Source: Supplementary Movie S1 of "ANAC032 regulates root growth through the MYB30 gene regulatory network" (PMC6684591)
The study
The authors study ANAC032, a NAC-family transcription factor picked from their earlier dataset of hydrogen peroxide (H2O2)-responsive genes in Arabidopsis root tips, and ask what it does in primary root growth under reactive oxygen species signalling.

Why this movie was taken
To follow the ANAC032 protein in living roots while they grow, with and without added H2O2. Roots are 5-day-old Col-0 seedlings carrying pANAC032::ANAC032-GFP, a fusion of ANAC032 to GFP driven by its own promoter. Green is ANAC032-GFP; red is probably propidium iodide, used to stain roots in the paper's other confocal images, but not stated for this movie. Left panel: control MS agarose medium. Right panel: MS agarose medium with 500 µM H2O2. More than one root can be in view in a panel. Confocal images every 20 min for 20 h according to the movie legend (the methods say every 30 min); the clock at top right runs from 00:00 to 20:00 (h:min). Scale bar 250 µm.

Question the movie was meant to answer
Where along the root is ANAC032-GFP seen as the root grows, and does its position or brightness differ between control and H2O2 medium over time?

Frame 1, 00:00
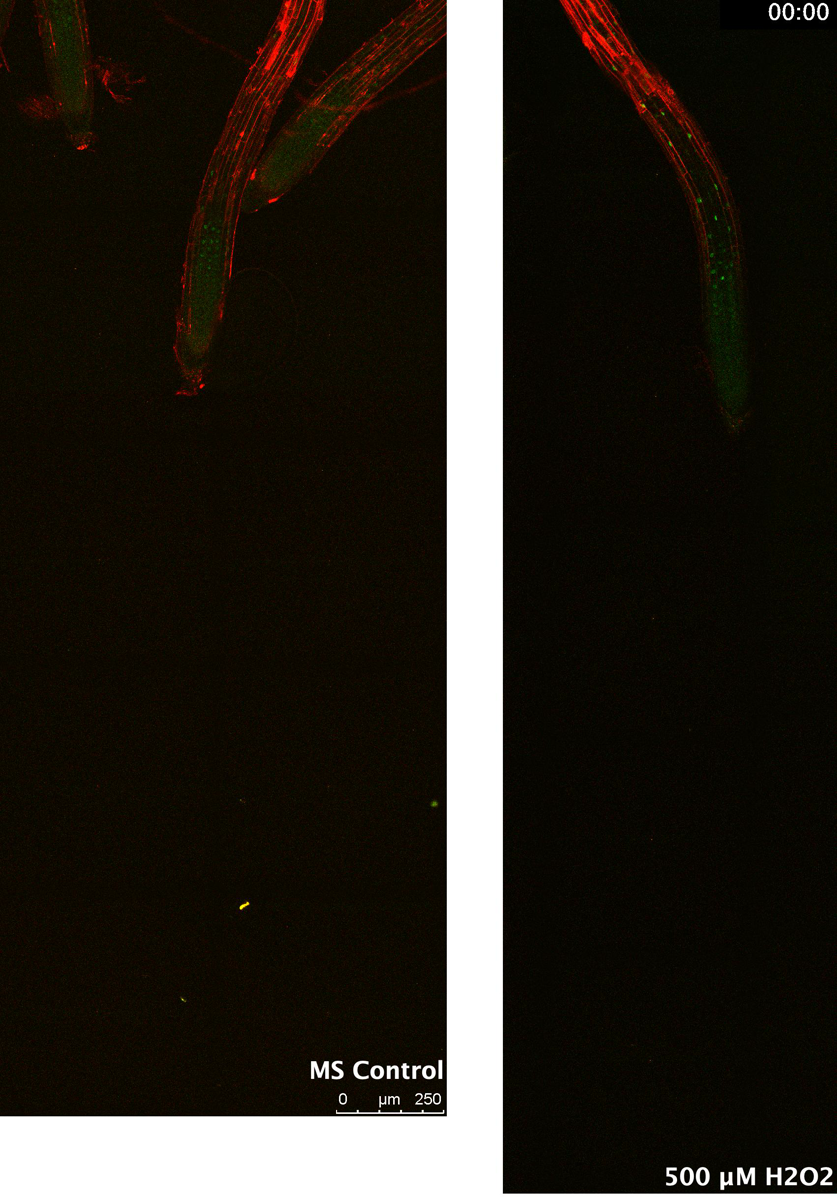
The growing Arabidopsis root is a conveyor belt: meristem cells behind the root cap divide, pass through a transition zone, then elongate rapidly and differentiate, pushing the tip forward. H2O2 is one of the signals known to influence where cells stop dividing and start elongating. ANAC032 is a NAC transcription factor, so it should act in nuclei. Because the fusion uses its own promoter, nuclear GFP reports where the protein accumulates, combining transcription, translation and turnover. The experiment asks whether added H2O2 changes that domain or its level as cells move through it.

In the main control root, ANAC032-GFP marks a small cluster of faint nuclei in files roughly 300–400 µm behind the tip, probably the upper meristem or transition zone. The younger meristem shows only a diffuse haze, which could be weak protein or autofluorescence, and the neighbouring control roots show little distinct nuclear signal. In the H2O2 root, nuclei are already brighter and extend farther shootward, among longer cells outlined by the probable propidium iodide wall stain. This could be a rapid response, if the root met H2O2 before imaging began, but a difference between individual roots or in focal plane is equally possible. Later frames must separate these.

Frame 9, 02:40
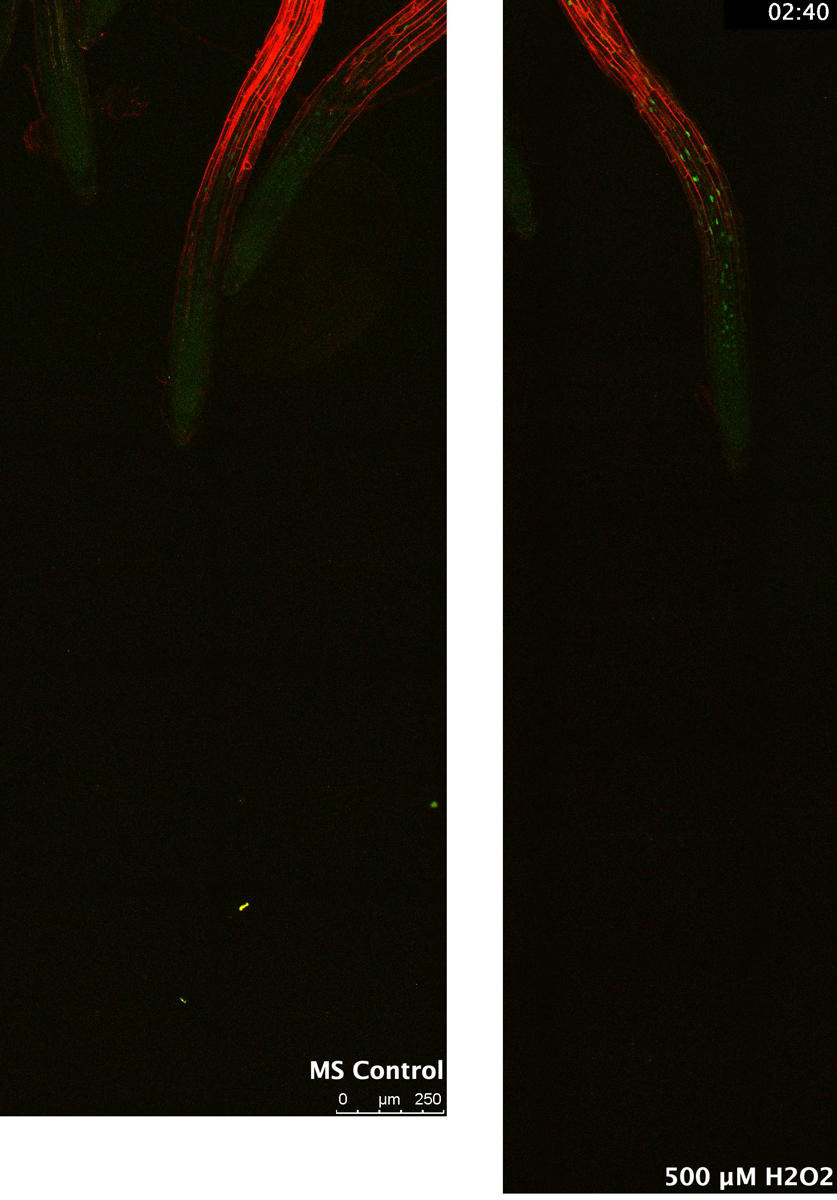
Roots on both media keep growing, so cells are still being displaced shootward relative to the advancing tip. The main control root advances roughly 150 µm and its right-hand neighbour about 190 µm, against about 90 µm for the H2O2 root. The H2O2 tip barely moves before about 01:20 and speeds up after 01:40, probably recovery from mounting. One root per condition is too few to call growth inhibition.

ANAC032-GFP diverges between the two main roots. In the control, the faint cluster spaces out as its cells begin to elongate, then becomes barely distinguishable; the protein could be degraded or diluted, or the nuclei may have left focus. Yet scattered nuclei show among its older cells, and the right-hand control has gained distinct nuclei behind its meristem by about 02:00, so untreated roots also carry the protein. In the H2O2 root, nuclei stay bright, with the clearest among elongating and older cells and roughly twice as bright as the best control nuclei, while smaller nuclei light up closer to the meristem. New cells therefore seem to accumulate protein as the tip advances, and older ones retain it. This persistence makes a momentary focus difference less likely, but root-to-root variation remains possible.

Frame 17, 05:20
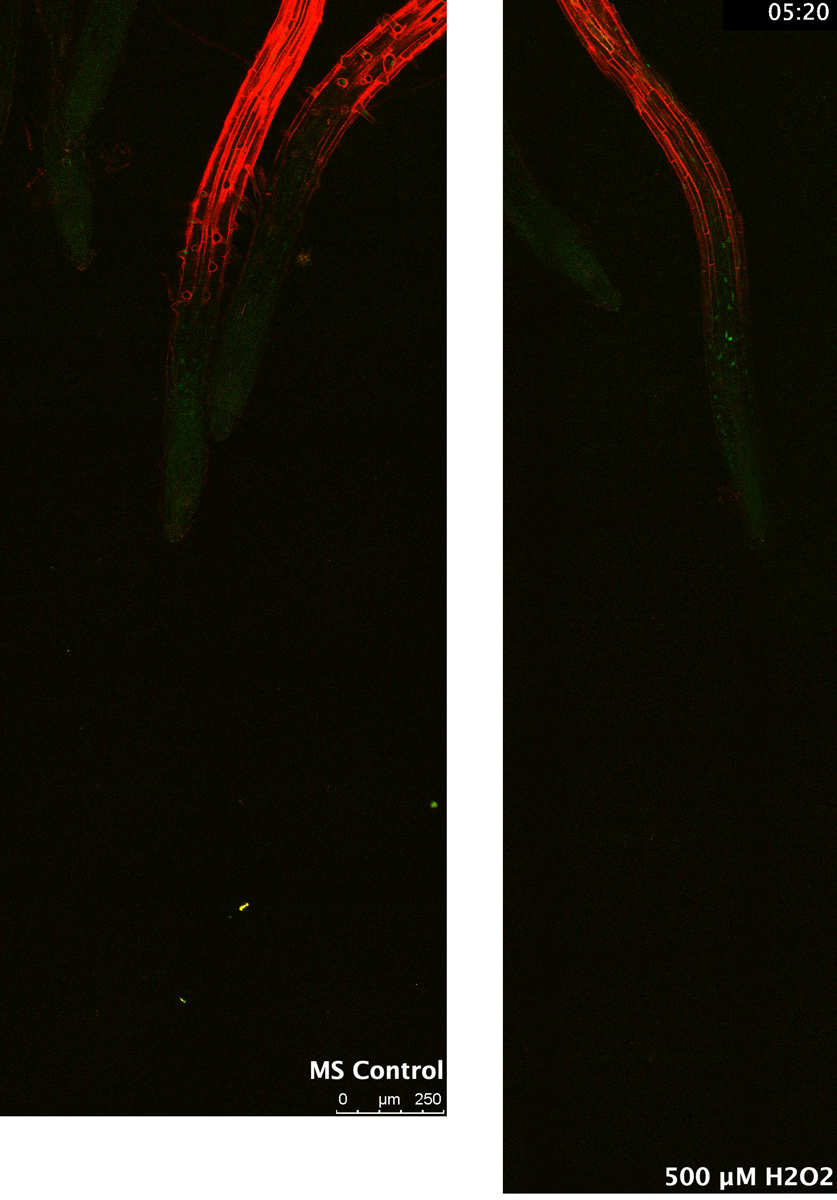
The control epidermis now starts making root hairs: ring-like and projecting outgrowths are clear in the main root and its right-hand neighbour from about 03:20, and in the main root they spread tipward to roughly 570 µm behind the tip. Such a short distance suggests that cells leave elongation early, possibly after mounting. The main H2O2 root shows no clear hairs, but its epidermal surface may be out of focus.

In that H2O2 root, ANAC032-GFP remains nuclear, but its domain moves forward with the tip. The brightest nuclei now lie about 480 µm behind it, and those in older cells have largely faded, to about a third of their 02:40 brightness, weakening my earlier claim that older cells retain the protein; turnover or focus could explain this. Faint control nuclei reappear 350–450 µm back, so ANAC032 was not lost there. The second H2O2 root shows no comparable nuclei, keeping root-to-root variation open. It advances about 270 µm, against 185 µm for its neighbour and 160–350 µm in controls, so growth inhibition is not evident.

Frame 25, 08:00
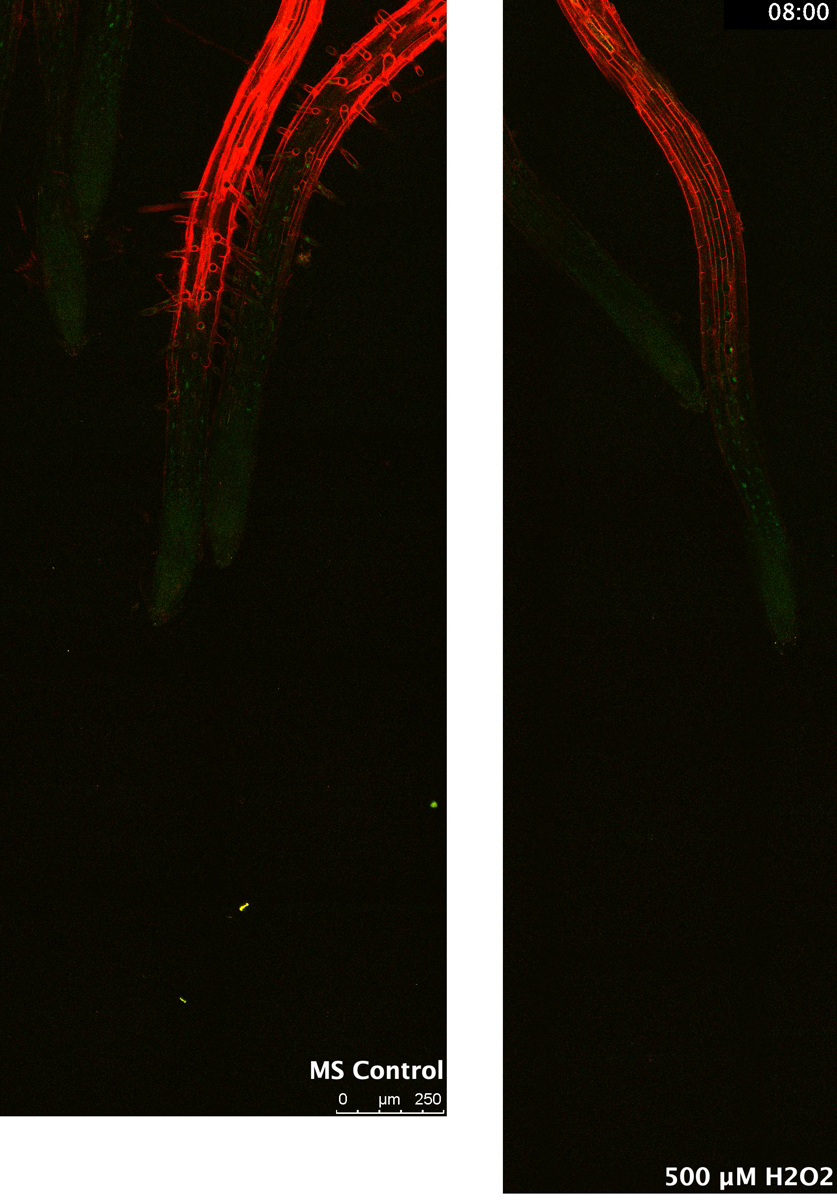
The ANAC032 domain now looks like a moving developmental window: cells gain nuclear protein near the onset of elongation and lose it as they mature. In the main H2O2 root, the brightest nuclei hold their place until about 06:40 while the tip grows away, so those cells have left the growth zone. They then fade, and dimmer nuclei about 300–550 µm behind the tip replace them. Turnover would explain this, though focus may contribute.

Control nuclei become clearer, especially in the right-hand root, reaching its young hair zone, and in a root at the far left. The early contrast between media therefore narrows, perhaps as the roots recover from mounting or the H2O2 is broken down. The second H2O2 root still shows mostly haze, and its tip has just reached its neighbour's flank.

Control hairs lengthen by tip growth, while new ones keep starting about 530 µm behind the main tip. The main H2O2 root begins hairs too: round outlines, some beside a bright nucleus, appear from about 07:20, the youngest roughly 600 µm behind its tip. H2O2 roots advance about 250–330 µm, against 200–300 µm in the three measured controls, so growth inhibition is still not evident.

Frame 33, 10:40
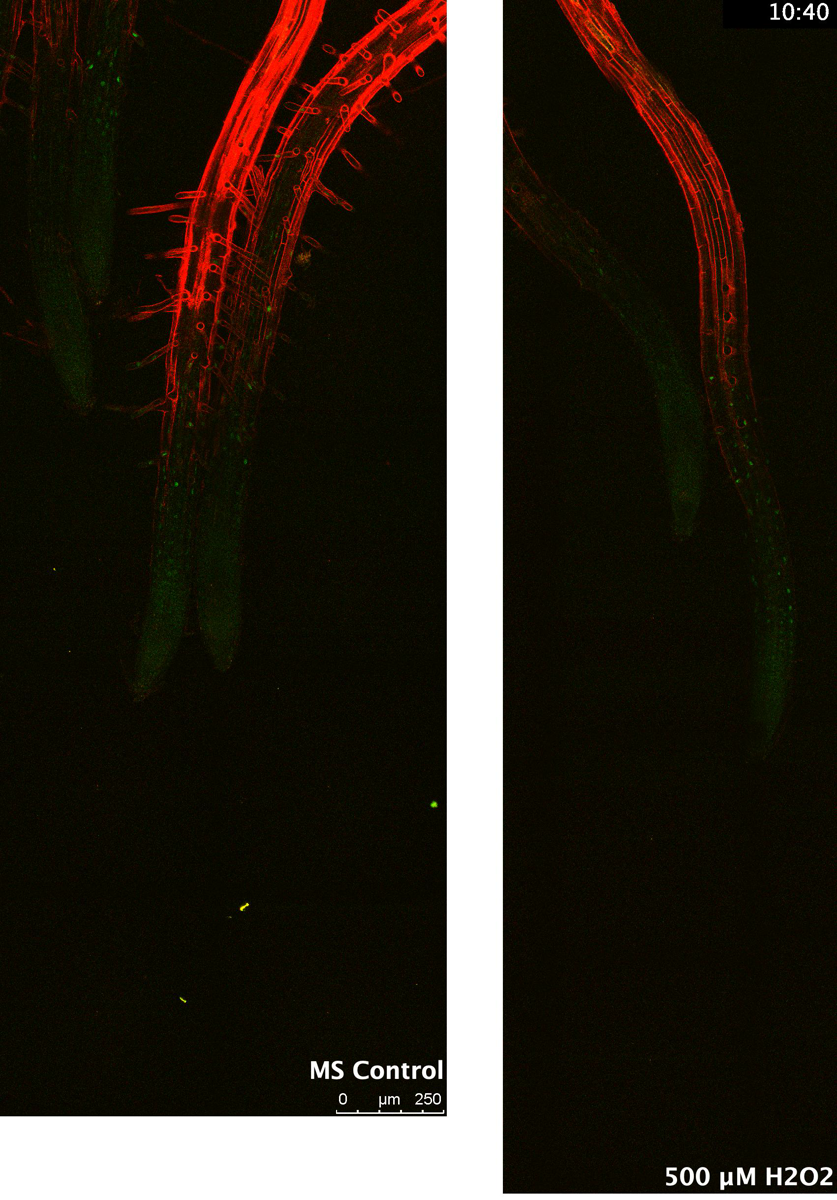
ANAC032 keeps its place as cells stream through this window, now in roots on both media. The main H2O2 root has small labelled nuclei about 250–475 µm behind the tip, in new cells, while scattered nuclei remain visible to roughly 800 µm, so loss during maturation is gradual or uneven. The second H2O2 root, mostly haze before, gains distinct nuclei about 650 µm back from about 09:40. A far-left control root also brightens strongly, so much of the difference lies between individual roots (or focal planes) rather than media.

That second H2O2 root meets its neighbour's flank at about 08:00–08:40 and then turns to run alongside it, which requires unequal elongation across its flanks. The timing makes contact the likeliest trigger; gravitropism could contribute.

Control hairs lengthen markedly, and some contain bright spots, probably nuclei carrying ANAC032-GFP, since Arabidopsis hair nuclei migrate into growing hairs [PMC11178823]; autofluorescence is possible. In the main H2O2 root, hair outlines become sharper and more numerous. They are hairs seen end-on, so their length cannot be read, but bright nuclei sit beside or inside several of them, as if they too were entering hairs.

H2O2 roots advance about 235–290 µm, against 140–245 µm in controls: still no inhibition.

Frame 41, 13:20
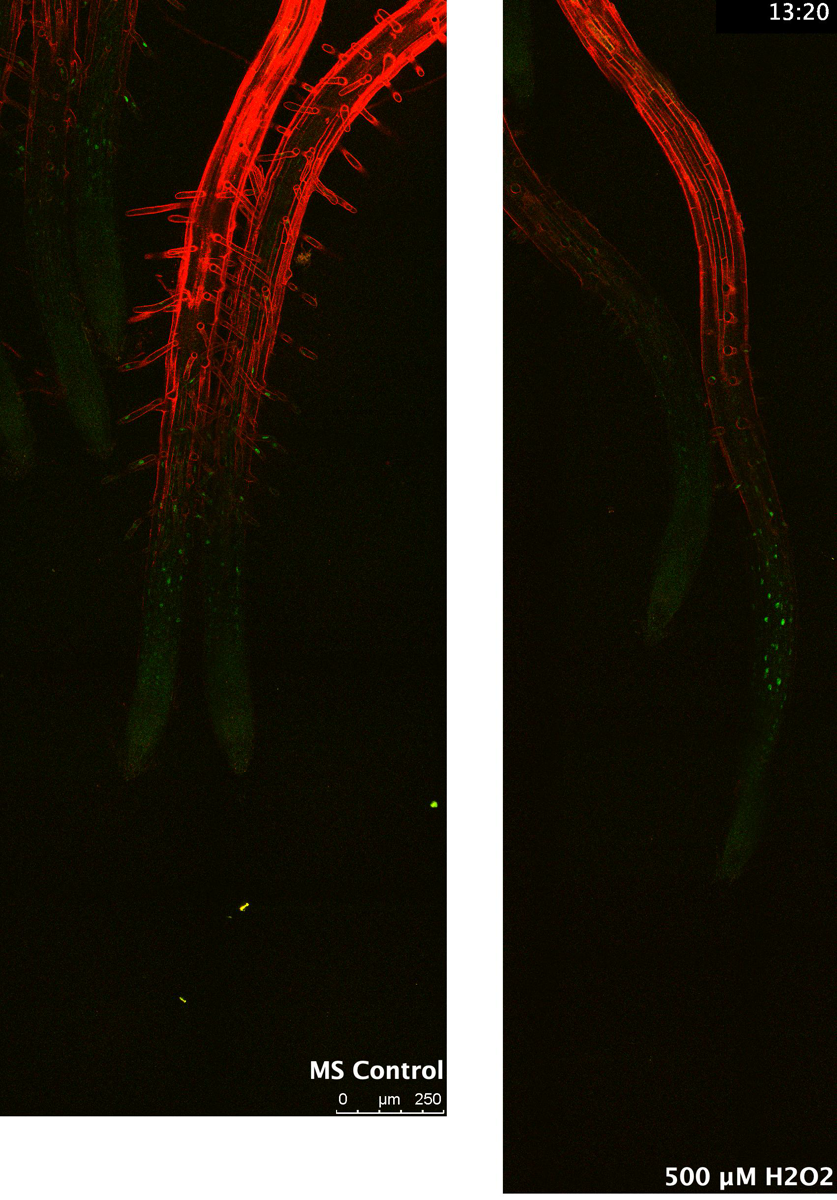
The main H2O2 root's ANAC032 nuclei brighten abruptly: between 11:00 and 11:20 many nuclei about 300–650 µm behind the tip become up to three times brighter together, where mostly small, dim ones were visible. New protein could hardly appear in so many cells within one 20-min interval. The meristem haze meanwhile falls by about a quarter, its outline narrows, and the tip's apparent advance doubles to 50–70 µm per 20 min until 12:20. The root therefore probably tilted, bringing other, already labelled cells into the optical section; real accumulation may add to this but cannot be separated. These nuclei then nearly hold their place while the tip grows away, so their cells have largely finished elongating, and now lie about 450–850 µm behind it.

In controls, spots become clearer inside young, lengthening hairs, strengthening the idea that they are hair-cell nuclei carrying ANAC032-GFP. Main-root hair initiation reaches about 620 µm behind the tip. The youngest hair outlines in the H2O2 root lie roughly 850–950 µm back, perhaps because its differentiation zone now trails farther behind, or because the section no longer reaches the epidermis nearer the tip.

Both H2O2 roots bend past their earlier course, the second one away from the neighbour it had met; waving growth is possible. They advance about 250–305 µm, the main one's figure probably inflated by the tilt, against 115–240 µm in measured controls: still no inhibition.

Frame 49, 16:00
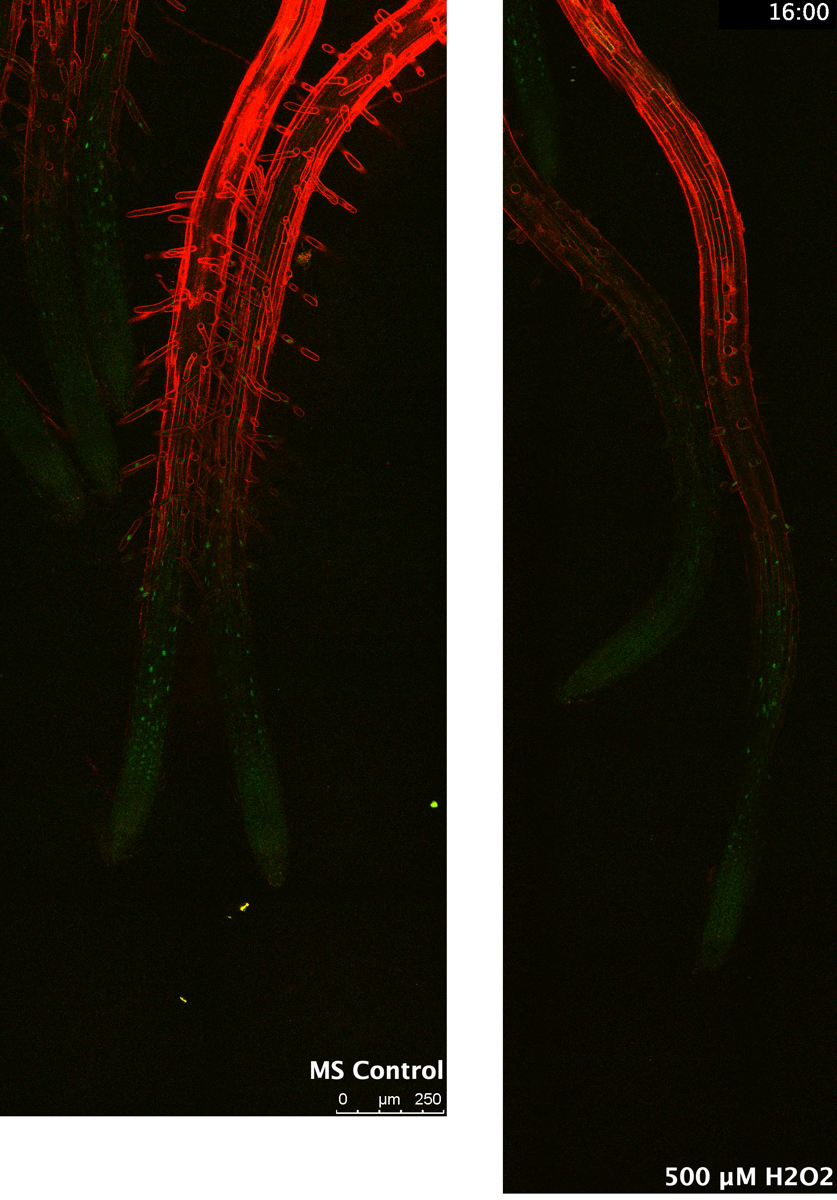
ANAC032 again shows in newer cells as older ones mature, and the two media now look more alike. In the main H2O2 root, the bright nuclei stay bright until about 14:40, then fade roughly 600–850 µm behind the tip over about an hour, while smaller nuclei appear about 300–450 µm back. Turnover fits, but the meristem haze recovers over the same hours, as if the root were tilting back, so the section may also be leaving those nuclei. The main control root's nuclei brighten more gradually, about 250–500 µm back, and a third root entering on H2O2 already carries distinct nuclei behind its meristem.

The second H2O2 root bends strongly away from its neighbour. Contact may have started the turn, but its tip is now free, so waving or a local chemical gradient could be keeping elongation unequal across its flanks; gravity's direction in this field is unknown, so gravitropism cannot be judged. Control hairs are long. The second H2O2 root's hairs project about 50 µm, and the main H2O2 root shows mostly end-on outlines, whose length is hidden. H2O2 might disturb tip growth, but the view does not establish it.

H2O2 roots advance about 180–250 µm, controls 100–280 µm: growth inhibition is still not evident.

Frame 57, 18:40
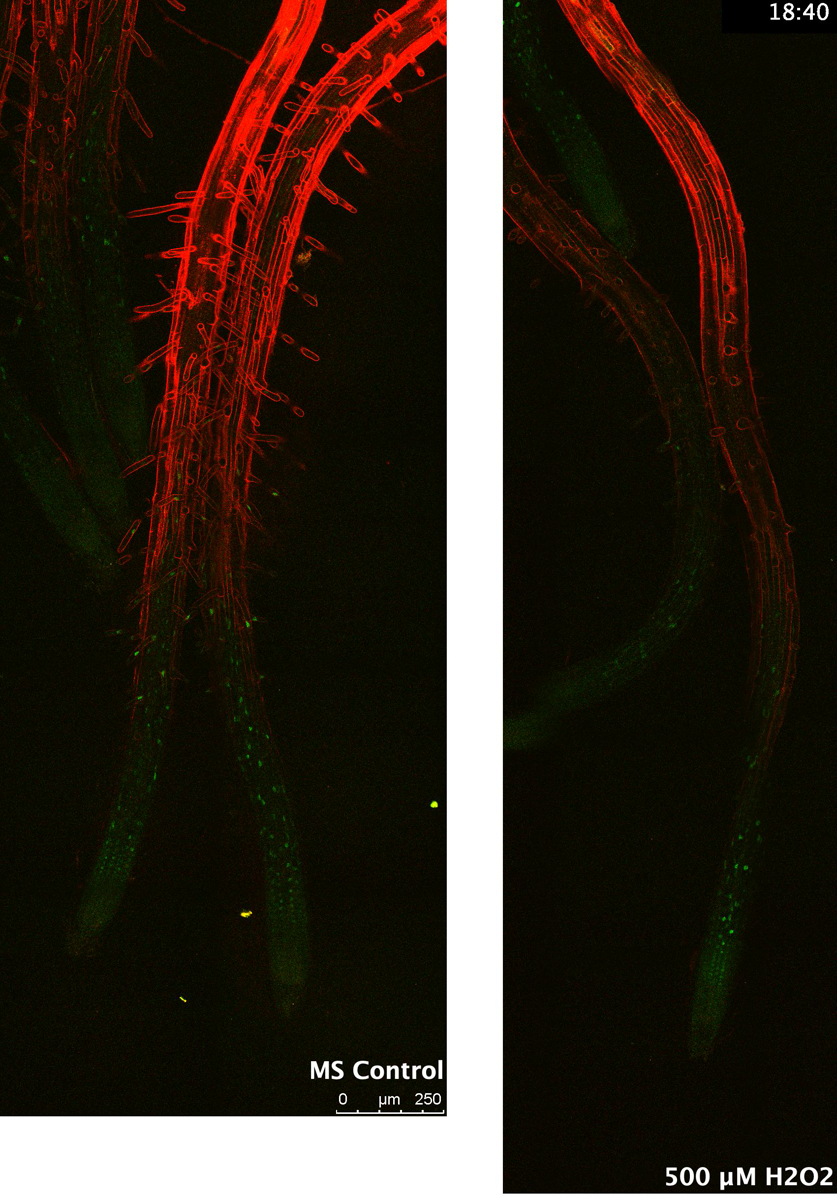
ANAC032 appears again in freshly displaced cells, now on both media. In the main H2O2 root, nuclei about 200–550 µm behind the tip brighten progressively from about 17:40 over roughly an hour, while those bright at 16:00 fade to faint traces as their cells mature. This gradual rise, with the meristem haze up only slightly, fits real accumulation better than the sudden step at 11:20, though better focus may add to it. The right control root shows an equally clear rise about 350–900 µm back from about 18:00, nuclei emerge from haze in the second H2O2 root, and those in the third become brighter. Developmental stage therefore predicts ANAC032 position better than medium does; any effect on level is hidden by root-to-root and focal differences.

The second H2O2 root keeps growing on its diverted course until its tip leaves view. The hairs projecting from its flank stay near 50 µm, although a few pieces of hair lie farther from the root and show that others run out of the section. Long control hairs exceed 100 µm, but many on the right control project only 50–90 µm. H2O2 disturbance of hair tip growth is therefore possible but unproven.

H2O2 roots advance about 210–250 µm, controls 210–290 µm: still overlapping.

